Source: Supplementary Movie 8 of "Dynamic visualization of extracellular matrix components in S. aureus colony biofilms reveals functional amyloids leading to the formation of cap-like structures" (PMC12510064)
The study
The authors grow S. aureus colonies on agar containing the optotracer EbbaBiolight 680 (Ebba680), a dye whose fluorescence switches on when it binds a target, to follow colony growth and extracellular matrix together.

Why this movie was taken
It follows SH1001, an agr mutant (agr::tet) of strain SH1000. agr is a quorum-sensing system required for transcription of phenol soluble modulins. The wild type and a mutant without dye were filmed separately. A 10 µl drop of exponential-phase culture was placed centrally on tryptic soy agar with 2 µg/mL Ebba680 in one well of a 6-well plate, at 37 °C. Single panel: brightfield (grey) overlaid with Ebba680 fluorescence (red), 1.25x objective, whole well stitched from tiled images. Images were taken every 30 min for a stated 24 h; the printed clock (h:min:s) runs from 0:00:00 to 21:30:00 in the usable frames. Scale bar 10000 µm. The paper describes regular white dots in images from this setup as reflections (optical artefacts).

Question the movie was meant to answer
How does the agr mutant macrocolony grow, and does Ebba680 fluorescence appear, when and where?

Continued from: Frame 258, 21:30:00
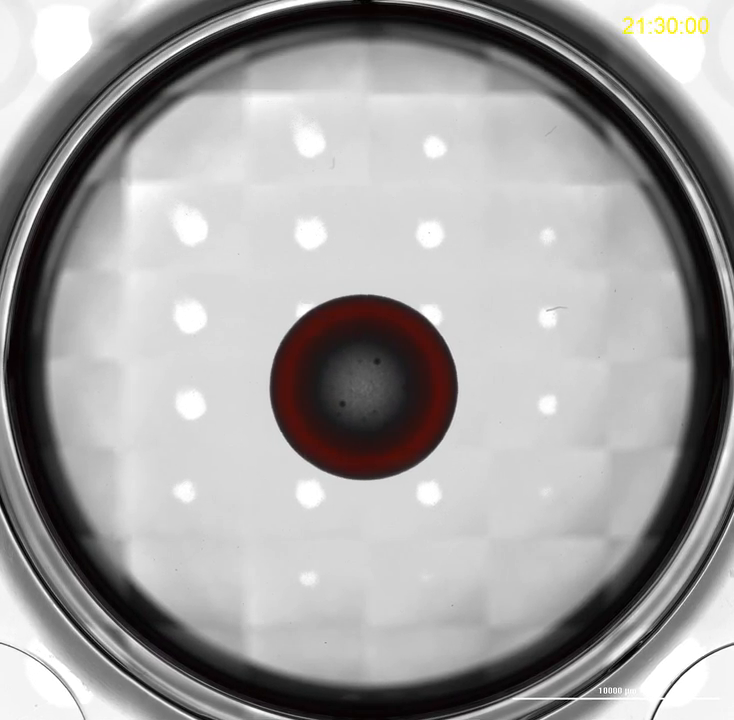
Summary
*S. aureus* cells lack flagella, so this colony grows by division, crowding and outward pushing. Without functional *agr*, its cells should make little or no PSM surfactant or PSM amyloid. The drop left a sparse footprint about 7.4 mm across. From 0:30 to 4:30 the cells filled and thickened it into a dark lawn, with the edge moving less than 0.1 mm. The outer zone became densest, probably because cells were seeded more densely there and draw nutrients from uncolonised agar, while the centre stayed paler. After 4:30 the margin advanced steadily, slowing only from about 47 to 40 µm/h, giving a smooth, round colony of about 9.0 mm at 21:30. Ebba680 signal was faint at 6:00–6:30 and a continuous ring by 8:00. Its brightest line stayed at the original drop edge throughout, while the margin moved about 0.8 mm beyond it. The ring widened both inward and outward, and brightened ever more slowly to the end. The identity of the dye-binding material is unknown; cell-wall polymers, a reported target of this dye (PMC12494981), are the simplest candidate.

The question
For this strain under these conditions, the movie answers clearly. The *agr* mutant forms a smooth disc that first thickens (0:00–4:30), then expands slowly to about 9.0 mm (12:00, 20:00 and 21:30). Ebba680 fluorescence does appear: none is visible at 4:30, a trace at 6:00–6:30, a ring by 8:00, and a broader, brighter ring at 12:00 and 20:00. It stays in the outer zone, with no clear central signal, though the brightfield overlay could hide weak fluorescence. A mutant colony filmed without dye shows no such ring, which supports dye as the source if fluorescence was displayed alike. What *agr* does is only partly addressed: some signal probably does not need PSMs. The separately filmed wild type on dye lit up at about 5:30 and looked four to five times brighter at 12:00, so *agr* probably raises the signal, provided the display settings match. It did not spread faster (about 30 µm/h between 9:00 and 20:00, against about 43 µm/h here), so slow spreading is not explained by missing PSMs. These are single movies, and the frames of this one stop before 24 h.

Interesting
1. The strongest Ebba680 band marks the original drop edge from its first appearance to the end, and the wild type's band also lies near its drop edge. Dense early deposition there may favour accumulation of binding sites. Confidence in the position is high, in the cause low, because nutrient or dye supply would also favour this zone. Varying drop size, or seeding uniformly without a drying edge, would separate these.

2. Inside the drop edge, signal becomes visible as each zone reaches similar opacity, so the ring's inward spread may simply follow thickening. Yet at equal opacity, ground nearly 1 mm inside the drop edge shows only about half the signal of the drop edge, so supply of dye, oxygen or nutrients may matter too. Confidence is moderate, because transmitted light is a poor measure of very dense growth. Vertical sections stained after growth, alongside an oxygen probe and a constitutive reporter, would test whether targets or dye are missing.

3. The margin advances almost constantly after 4:30, while interior specks stay fixed. Growth that widens the colony is probably confined to a narrow edge zone. Confidence is moderate, as upward growth is invisible from above. Photoconvertible or growth-reporting cells, with height profiling, would map division; changing agar nutrients should change the speed.

